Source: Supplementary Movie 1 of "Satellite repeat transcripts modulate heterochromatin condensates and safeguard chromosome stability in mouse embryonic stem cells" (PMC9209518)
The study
The authors study constitutive heterochromatin in living mouse embryonic stem cells (E14Tg2a). In mouse interphase nuclei, heterochromatin from different chromosomes clusters in bodies called chromocenters, whose main DNA sequence is the major satellite repeat (MSR).

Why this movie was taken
It is part of the basic description of a live reporter. A stable line carries a doxycycline-inducible TALE protein, designed to bind MSR DNA and fused to the green fluorescent protein mClover (the caption says TALE-GFP). Doxycycline was given to switch on the reporter; no other treatment is stated. One greyscale panel shows several cells; brighter means more reporter. Images were taken every 15 min for 72 frames (18 h). Live imaging in the paper used a spinning disk confocal with a 60x objective and maximum-intensity projection of z-stacks 0.5 µm apart; that this applies to this movie is likely but not stated. No clock or scale bar is visible in the frames seen.

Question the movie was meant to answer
Where is the reporter signal in the cells, and what happens to it over time as cells go through the cell cycle?

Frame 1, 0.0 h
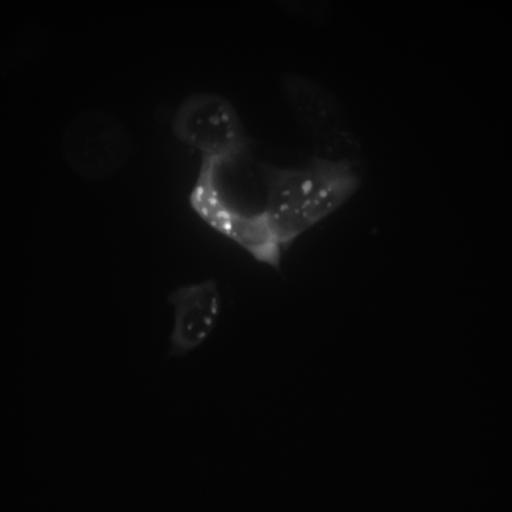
In these mouse embryonic stem cells, pericentromeric major satellite DNA from several chromosomes gathers during interphase into compact chromocenters. The doxycycline-induced TALE-mClover is made in the cytoplasm, enters the nucleus and binds this repeat by sequence, so each nuclear focus should report where satellite DNA is concentrated. At mitosis the chromosomes condense and the nuclear envelope breaks down, and the daughters must then rebuild chromocenters. The movie can test whether the reporter stays on the satellite DNA throughout, and how the foci are regrouped.

At the start, the clearly expressing cells look to be in interphase: each has several separate foci of unequal size scattered within a nucleus, with no metaphase plate or separating chromosome sets. The differing sizes fit clusters holding different amounts of satellite DNA, though projection could merge neighbours. In the isolated cell and the rounded cell at the top of the colony, the nucleoplasm is darker than the surrounding cytoplasm, so nuclear reporter is mostly concentrated at foci while a diffuse pool remains outside, probably newly made or not yet imported protein. Expression varies widely: two colony cells are bright, others barely detectable, and the dark gap between the bright cells may hold a non-expressing neighbour. Uneven induction is likely, but one frame cannot show whether expression is still rising.

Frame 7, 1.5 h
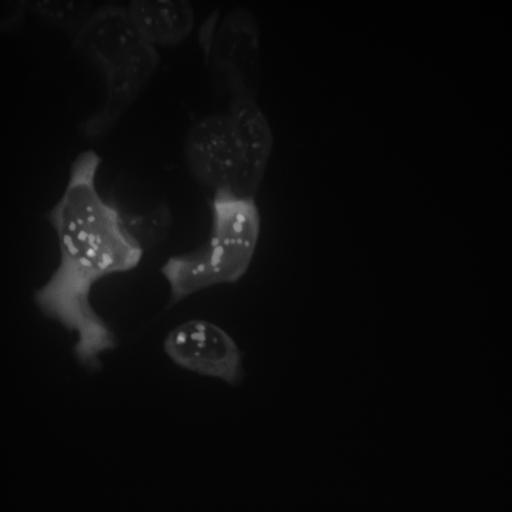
The cells stay in interphase but are highly motile, and their chromocenters persist as separate bodies while the nuclei are carried along and reshaped. The two bright cells thrust out and withdrew broad, probably actin-driven protrusions, packed together until about 1.0 h, then drew apart. This was migration, not division: each already had its own nucleus full of foci, and no chromosomes condensed or segregated. Foci regroup in projection within 15 min, and the right-hand bright cell now has a row of small foci beside an elongated one. Nuclear rotation and deformation could explain this, so it does not prove chromocenter fusion.

Reporter is probably still accumulating: the isolated cell has brighter cytoplasm and foci around a still dark nucleoplasm, and dim colony cells now show recognisable foci, although changes in height or focus may contribute. Faint foci beside the left-hand bright cell support a weakly expressing neighbour in at least part of the earlier gap.

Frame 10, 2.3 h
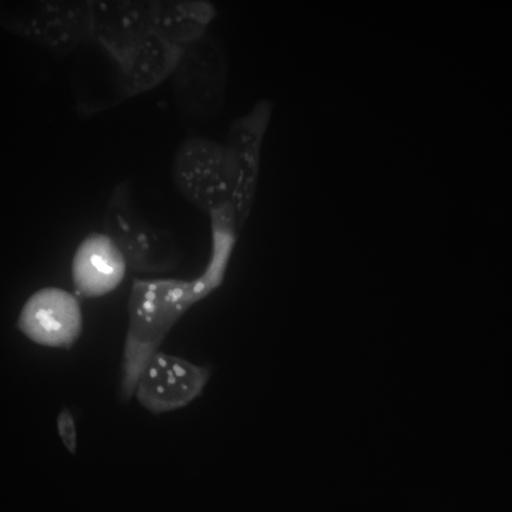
Mitosis has run from nuclear breakdown to segregation at the site of the left-hand bright cell within about 30 min, and the TALE reporter stays with the satellite DNA through it. At 1.8 h its foci were still separate within a darker nucleus. By 2.0 h that dark nucleus was gone and the foci formed a compact upper cluster and a looser lower group, as expected if envelope breakdown let cytoplasmic reporter mix in; the two groups may already have been separating sets.

By 2.3 h there are two rounded cells, each with one bar of satellite DNA, and a small spot between them that may be a midbody. The bars are most likely the chromosome sets of telophase daughters. Two metaphase cells that had overlapped until now are the alternative, but only one dark nucleus was evident at 1.8 h. The pair holds the same total reporter as the cell did at 1.8 and 2.0 h, so the sudden brightness comes from rounding, which stacks the signal in projection, not from new protein.

A detached fragment below is probably cytoplasm left by a retracting protrusion. The neighbours keep interphase chromocenters.

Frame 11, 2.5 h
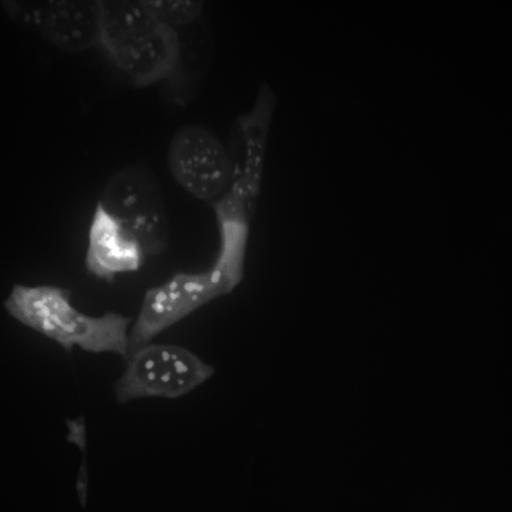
The two bright cells are leaving mitosis, as expected for telophase daughters of one division: each rounded cell has become one flattened cell with a single group of satellite DNA, and no further chromosome sets appear.

As the daughters respread, their chromosomes decondense. In the lower daughter the bar has loosened into several lumps and elongated pieces, while the angular upper one, perhaps still thicker, keeps a more compact, bent mass. The TALE reporter thus stays on satellite DNA through mitotic exit. Neither daughter yet shows the dark nucleoplasm and separate round chromocenters of its interphase neighbours, so nuclear reorganisation lags behind spreading; envelope re-formation itself is not visible.

The fragment below is now a strand, with a faint thread toward the lower daughter, suggesting a remnant of a retracted protrusion.

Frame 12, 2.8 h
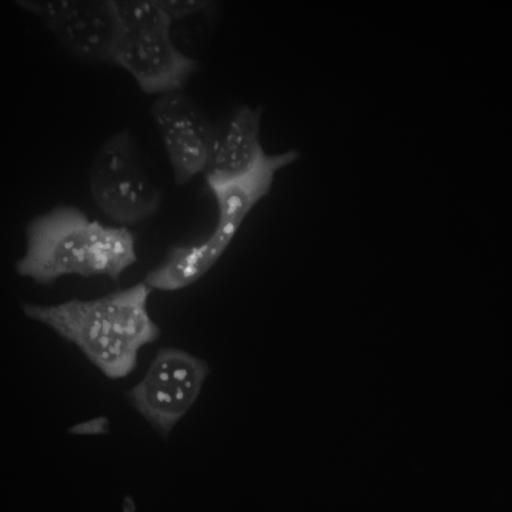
Both daughters are rebuilding interphase nuclei, about 30 min after they appeared as bars of satellite DNA. In each, the single mass has opened into many TALE-marked foci and short, lumpy pieces, spread through a region now slightly darker than the cytoplasm. That suggests a closed envelope once more separates nuclear and cytoplasmic reporter, although the contrast is still weaker than in the interphase cell below. The upper daughter, which lagged at 2.5 h, has spread broadly and dimmed, supporting thickness as the main cause of its earlier brightness; it keeps a larger central clump. Chromatin decondensation and nuclear expansion probably disperse the satellite DNA first, with rounding and merging into mature chromocenters still to come.

The curved interphase neighbour has drawn its nucleus into the narrow arm that held only cytoplasm before. Its chromocenters are strung along the arm, with a cluster at the rear, as expected from a nucleus squeezed during migration rather than from mitosis.

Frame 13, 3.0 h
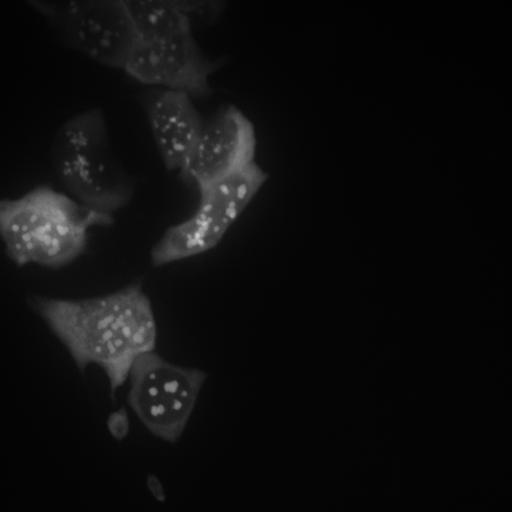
The daughters continue to sort their satellite DNA into discrete bodies, and recovery is still incomplete about 45 min after they appeared as paired bars. In the lower daughter, more of the lumpy pieces now stand apart as rounded foci. The upper daughter has separate foci around a persisting central clump, although it has contracted and moved away from its sister, trailing a thin process, so thickness may superimpose some foci. Both nucleoplasms remain much less dark than in the isolated interphase cell, probably because reporter mixed in at mitosis has not yet been cleared or bound.

That interphase cell keeps nearly the same chromocenter arrangement as it moves, showing that the pattern can be stable when the nucleus is little deformed. In the curved cell, the few large bodies at 2.8 h now resolve into about twice as many foci as the nucleus shortens and widens; deformation could spread them, or its chromosomes may be starting to condense.

The dim neighbour beside the upper daughter has changed in the same way, from about five foci to many small ones in two loose groups. With an elongated but still unrounded cell, this is probably its chromocenters coming apart as it prepares for mitosis, although nuclear rotation could contribute.

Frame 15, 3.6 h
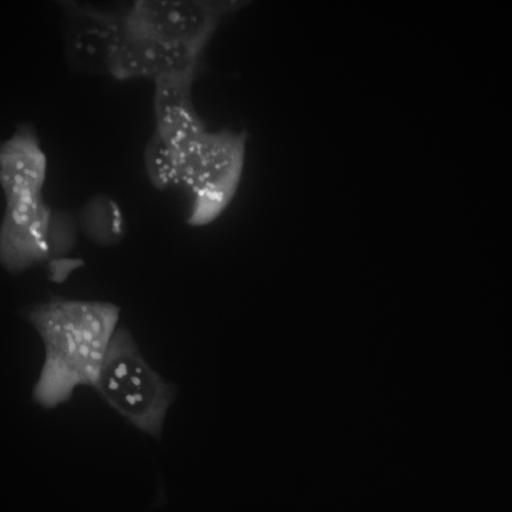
The dim cell beside the upper daughter has divided, so its loose foci at 3.0 h were probably chromosomes preparing to align. By 3.3 h the cell had rounded and its satellite DNA formed one metaphase-like plate. By 3.6 h there are two round, dim bodies with a bar at the outer side of each; the left bar overlaps the bright upper daughter in projection. Chromosome sets at opposite poles, with a cleft between the cells, fit late anaphase or telophase. The reporter stays on satellite DNA throughout.

The curved cell is probably following. Its foci had crowded into one end by 3.3 h, and its satellite DNA has now collapsed into a short, bright bar, most likely a metaphase plate seen edge-on. The cell has not fully rounded, so nuclear squeezing is not excluded.

The older daughters now hold rounder, better separated foci, though their nucleoplasm is still not as dark as in the interphase cell below. The upper one stretched toward its sister, then withdrew, apparently shedding a cytoplasmic fragment. In that interphase cell the whole chromocenter pattern turned about 50° anticlockwise since 3.0 h without changing its arrangement, so the nucleus rotated as a unit.

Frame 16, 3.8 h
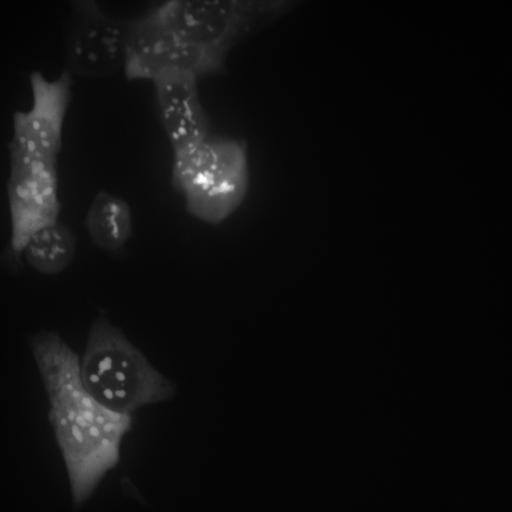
The two dim daughters are decondensing their chromosomes within 15 min of appearing as paired bars. The left one, now clear of the bright daughter, has opened its bar into many small lumps and short pieces of satellite DNA across a round cell. The right one keeps a thickened, uneven bar. The left set may be seen more face-on, so this need not mean different rates.

The curved cell's mitosis advances: the cell has rounded into a thicker body and the bar has become two bright satellite masses. They could be separating chromosome sets or a bent plate; the small foci beside them probably belong to an overlapping neighbour.

The lower bright daughter slides past the interphase cell, its larger, rounder chromocenters lying in a nucleus now more distinct from the cytoplasm. In the interphase cell, the touching pair of chromocenters has resolved into two bodies, by separation or rotation, while the overall pattern holds.

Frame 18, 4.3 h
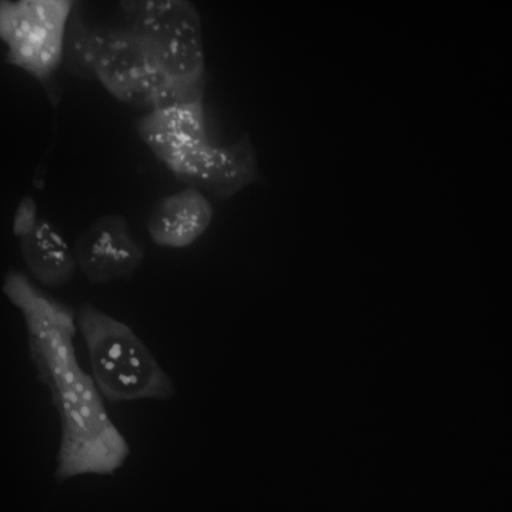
The curved cell was dividing: its two satellite masses at 3.8 h were separating chromosome sets, which settles the bent-plate alternative. Both loosened into lumps by 4.1 h. Now one set fills a round daughter with small, crowded pieces, while the other probably lies in the bright cell above, overlapped by the dimmer neighbour, so foci there cannot all be assigned. TALE reporter has again stayed on satellite DNA through mitotic exit.

The dim daughters, about 45 min after their paired bars, have spread but still hold short, irregular pieces. By contrast, the older bright daughters, two hours past theirs, carry fewer, larger, mostly rounded chromocenters, consistent with gradual coalescence. The upper one has moved rapidly toward the colony, leaving a long thread and a focus-free fragment, presumably cytoplasm without chromatin; its sister's nucleus has stretched, stringing out its foci.

In the interphase cell, two lower chromocenters now touch again; contact or rotation fits better than stable fusion.

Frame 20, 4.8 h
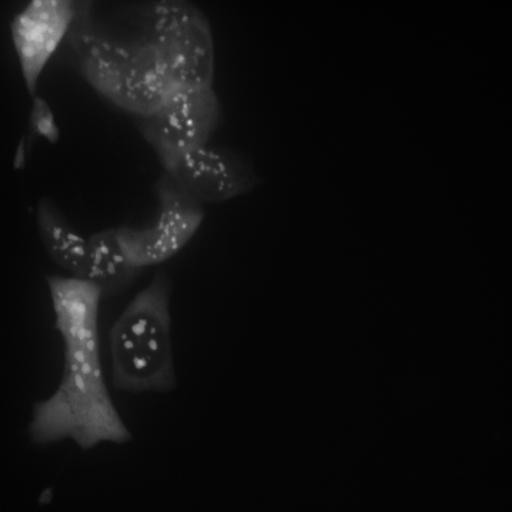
The daughters of the curved cell are now rebuilding interphase nuclei, about 1 h after their chromosome sets were separating. The lower one has flattened into a crescent, and its crowded pieces of satellite DNA have opened into small, mostly round foci. The bright cell above also spread and dimmed, and its cytoplasm is nearly as bright as the crescent's, supporting its identity as the other daughter. The rounded foci that lie over it are coarser than the crescent's, however, and a dim neighbour overlaps it, so those foci cannot be assigned with confidence.

The slightly older dim daughters have moved together but keep fewer, coarser, often elongated pieces. Satellite clusters therefore do not round up at the same pace in every cell, although nuclear orientation could exaggerate the difference.

In the interphase cell, the touching lower pair first appeared as one smaller, brighter body, then as an uneven lump, while the left pair moved apart. Nuclear rotation stacking two chromocenters fits better than fusion.

The lower bright daughter fans out at its lower end while its nucleus shortens, crowding the upper foci together.

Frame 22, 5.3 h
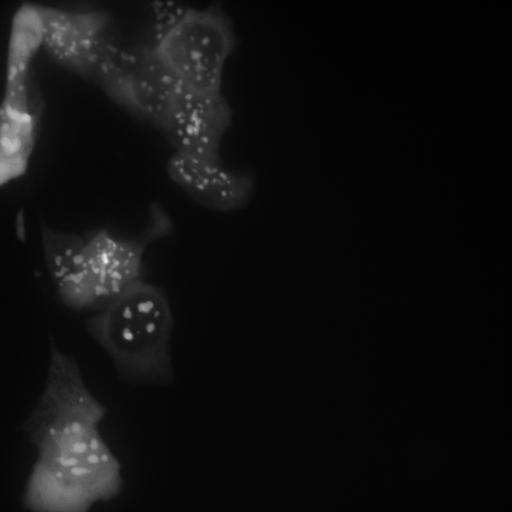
The isolated interphase cell shows nuclear rotation directly. Its chromocenter pattern has drifted clockwise since 4.3 h, reversing its earlier anticlockwise turn, and between 5.1 and 5.3 h it turned together by a further 20-30°, keeping its spacing, so the nucleus moved largely as a unit. The lower body changed from compact to bilobed and back to compact, again fitting viewing angle or brief contact; a small left focus now touches its larger neighbour, which is not yet evidence of fusion.

The crescent-shaped daughter has crawled over the older dim daughters, leaving a cytoplasmic tail. Its fine foci overlie their coarse pieces, so the bright streak there is probably superposition.

The lower bright daughter moved away from the colony, carrying its nucleus forward while its rear thinned. Its chromocenters flattened and spread sideways, consistent with nuclear deformation. Its sister stretched into a long arm; the bright bar at its wide end could be a compressed nucleus or overlap, and a new mitosis seems unlikely three hours after the last.

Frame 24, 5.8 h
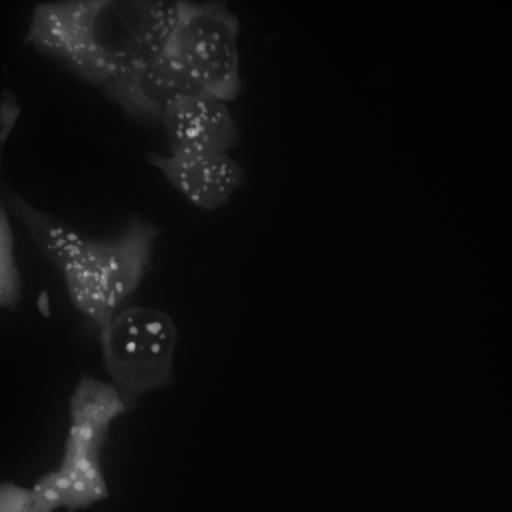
No cell enters mitosis in this interval. Instead, the chromocenters keep their identity while the nuclei around them deform and turn. The lower bright daughter pulls into a narrow column, and its nucleus appears to stretch with it: two foci lie at the neck and the rest at the base. The chromocenters that had flattened sideways are rounded again, so that flattening was reversible, as expected if force on the nucleus passes to compact but deformable heterochromatin.

In the interphase cell, the small left focus separates from its larger neighbour, so their contact was not fusion. The whole pattern turns slightly further clockwise, and the lower body goes from bilobed back to compact.

The bright streak has gone as the crescent daughter's fine foci and one dim daughter's coarse, now rounder, chromocenters slide apart, confirming superposition. Different chromocenter sizes therefore persist side by side. The upper bright daughter's visible part now lacks foci, so its earlier bar remains unexplained.

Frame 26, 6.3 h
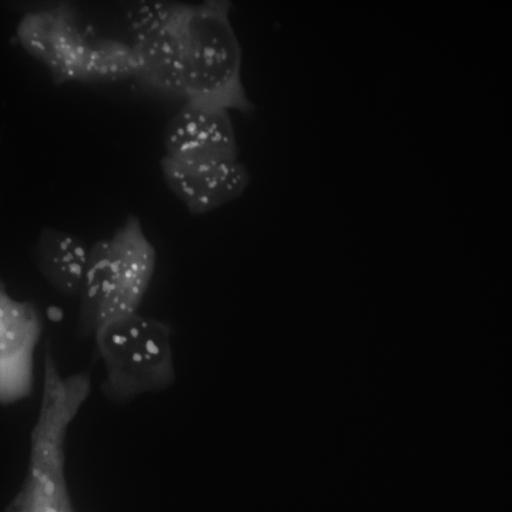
Interphase continues without visible mitosis, and the isolated cell's nucleus keeps rotating. Its chromocenters turned roughly 45° clockwise, mostly by 6.1 h, with only modest changes in spacing. Such near-rigid turning probably reflects cytoskeletal force on the whole nucleus. The left body became bilobed, so a viewing change or contact with a faint neighbour is likelier than growth.

One older dim daughter has pulled free with rounded chromocenters. The other, probably under the bright crescent daughter, holds elongated satellite pieces in an arc around a darker area. The arc lies beside the fine foci, so elongation here is not merely superposition; a nucleolus or nuclear folding could shape it.

In the colony, a bright cell curved around a dark, rounded region, stringing its foci along the bend before narrowing. The lower bright daughter briefly shortened, then elongated as it moved away. A bright cell re-entering at the edge, probably its sister, carries separate round foci, which argues further against recent mitosis.

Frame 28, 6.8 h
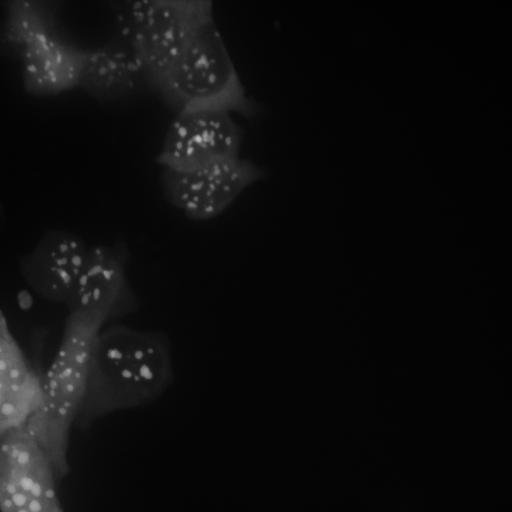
The crescent daughter migrates away from the older dim daughters, and its satellite DNA travels with it as many small foci. By 6.6 h its leading foci had entered a narrow neck. By 6.8 h the whole set lies in an elongated body beside the two bright daughters, so the nucleus probably followed a protrusion already extended in that direction. The foci stayed separate, with no lasting fusion evident.

Its departure confirms that the arc of elongated satellite pieces belongs to the dim daughter. Such shapes can therefore persist about three hours after mitosis, although its sister, now back alongside, has mostly rounded chromocenters.

The lower bright daughter has brought its nucleus back into view, with several large, round chromocenters about 4.5 h after division. This fits gradual coalescence, but a broader view of a less squeezed nucleus could exaggerate it.

The isolated cell's chromocenters turned another 20° or so clockwise, mostly after 6.6 h. No cell visibly enters mitosis.

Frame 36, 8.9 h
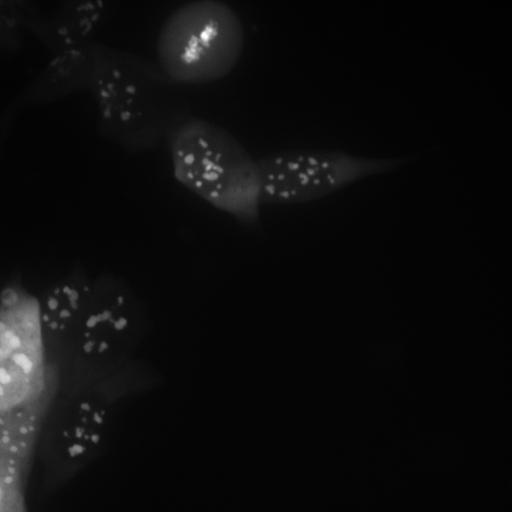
A colony cell at the upper edge has entered mitosis and aligned its chromosomes. At 8.1 h it still held separate chromocenters in an oval nucleus. By 8.6 h it had rounded, and its satellite DNA lay in one lumpy bar across the middle, a metaphase plate seen edge-on, with diffuse reporter filling the cell around it. At 8.9 h the bar had turned steeply but not split, so spindle or whole-cell rotation comes before visible segregation. The TALE reporter stays on the condensed satellite DNA.

The other cells remain in interphase. About five hours after mitosis, one dim daughter still keeps an arc of elongated, joined pieces, while the crescent daughter keeps fine foci as it slides along a very bright cell. That cell's large chromocenters became bar-like, then irregular, probably through nuclear squeezing. The isolated cell's nucleus turned further clockwise, then lengthened; its more numerous foci by 8.9 h could reflect separation or a changed view.

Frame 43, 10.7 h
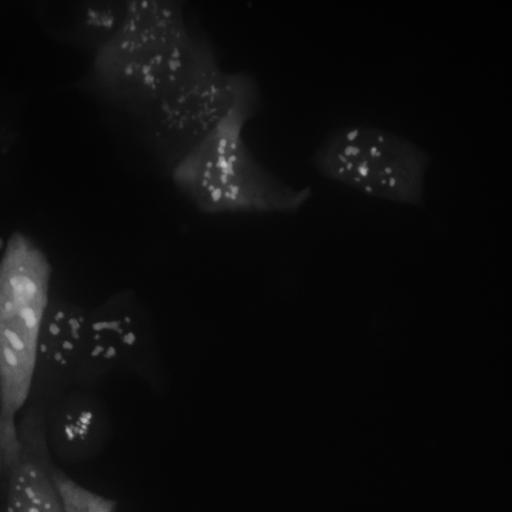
Chromocenters in the isolated cell come apart before its chromosomes align. Over 9.6-10.4 h its larger bodies give way to many small foci in a still darker nucleus; by 10.7 h the cell has rounded and its satellite DNA forms a compact, lumpy, plate-like group. Condensation probably separates the chromosomes whose pericentromeres shared each cluster, so the extra foci at 8.9 h may have been an early sign, although rotation also contributed.

The upper cell divides by 9.1 h, within 15 min of its turned plate. Its daughters respread and move into the colony; the lower one still carries fine, partly thread-like satellite pieces about 1.5 h later, so regrouping is much slower than segregation. The TALE reporter marks satellite DNA in both dispersal and rebuilding.

The dim daughter's joined arc bends into a straighter bar but persists about seven hours after division. A dim cell at the upper edge shows a compact bar, possibly another metaphase plate.

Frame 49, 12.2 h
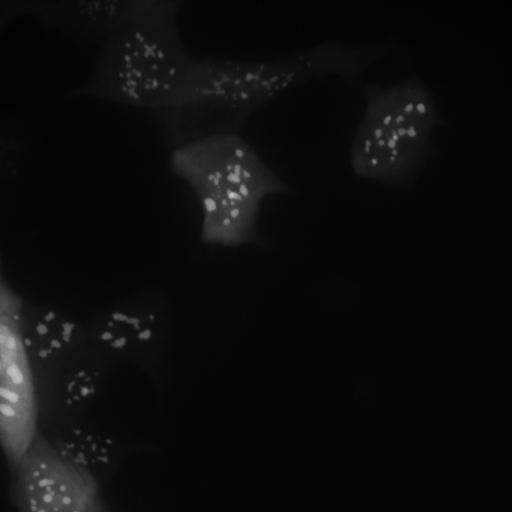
The isolated cell completes mitosis, and its daughters divide the satellite DNA between them much faster than they rebuild chromocenters. The loose group at 10.7 h tightened into a thin metaphase plate by 10.9 h, confirming alignment. At 11.2 h the plate was thicker and opened along part of its length, perhaps by a tilt or the first separation of the sets. By 11.4 h two daughters held separate sets, which opened into many small foci by 11.7 h. At 12.2 h these remain far finer than the parent's interphase bodies; the upper daughter has a compact cluster with one brighter clump, the lower a broader scatter. Unequal spreading or viewing angle could explain that difference. TALE reporter stays on satellite DNA throughout.

The lower daughter of the 9.1 h division in the upper colony stretches away and still holds fine, partly thread-like satellite pieces about three hours later. The undivided cell beside it moves the other way: its 8-11 coarse bodies, held since 9.1 h, become about 16-18 smaller foci over 11.7-12.2 h. Early chromosome condensation could pull its chromocenters apart, as it probably did in the isolated cell, but nuclear spreading is also possible.

The dim daughter's joined bar bends but persists about 8.5 h after mitosis, so some elongated assemblies are long-lived. The dim edge cell's bar has given way to loose foci, compatible with mitotic exit, though no segregation is visible.

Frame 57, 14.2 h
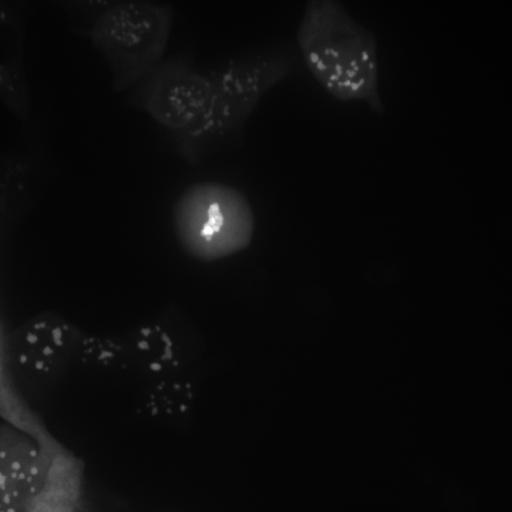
Two more cells enter mitosis, and TALE reporter again stays on satellite DNA throughout. The upper colony cell whose coarse bodies had come apart carries over 20 small foci by 12.4-12.7 h, then rounds with a loose band of foci at 13.2 h, tightens it into a thin metaphase plate by 13.4 h, and has become two separate daughters by 13.7 h. Dispersal thus preceded its alignment by more than an hour. At 14.2 h both daughters still carry many fine foci; the lower overlaps a neighbour, so not all foci there can be assigned.

The bright central cell repeats the isolated cell's sequence. Its coarse chromocenters give way to more numerous, smaller bodies over 13.2-13.9 h, before full rounding. By 14.2 h the cell is round, and its satellite DNA forms a compact, lumpy plate, with diffuse reporter filling the dark nuclear space, as expected after envelope breakdown. Condensation probably pulls clustered pericentromeres apart first; in mouse cells chromocenters are known to dissociate into individual chromosomes at mitosis (PMC7349813).

Regrouping stays slow: the isolated cell's daughters keep mostly small foci nearly 3 h after division, even as one migrates past the dim cells. The dim daughter's joined assembly turns clockwise with its nucleus and persists about 10.5 h after mitosis.

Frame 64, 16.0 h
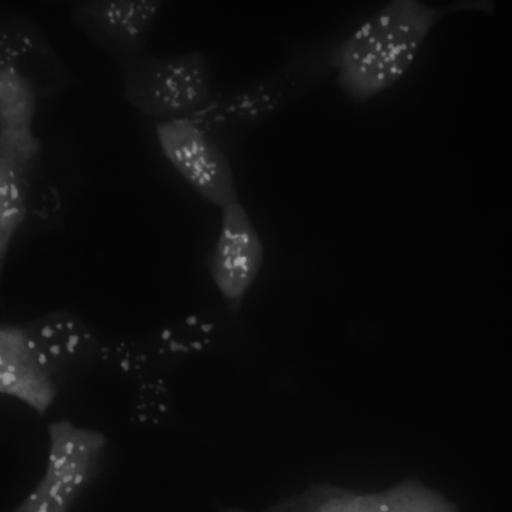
The bright central cell completes mitosis and quickly parcels out its satellite DNA, again with TALE reporter bound throughout. By 14.5 h two rounded daughters each hold one bar; by 14.7 h these bars are loosening, and by 15.2 h they have opened into many small foci and short pieces. The daughters then elongate and draw apart, meeting at a narrow neck by 16.0 h. About 1.5 h after segregation, neither has regained the parent's coarse chromocenters, so reclustering again lags.

The dim daughter's long-lived joined assembly changes differently: its arc held until about 15.5 h, then gave separate rounded bodies and a shorter elongated piece. The links were probably contacts that can come apart, although rotation could contribute.

In the upper colony, two overlapping sets now resolve into a compact nucleus and a stretched one. The bright cell beside them shows more dispersed foci as it spreads; flattening or early condensation could explain this.

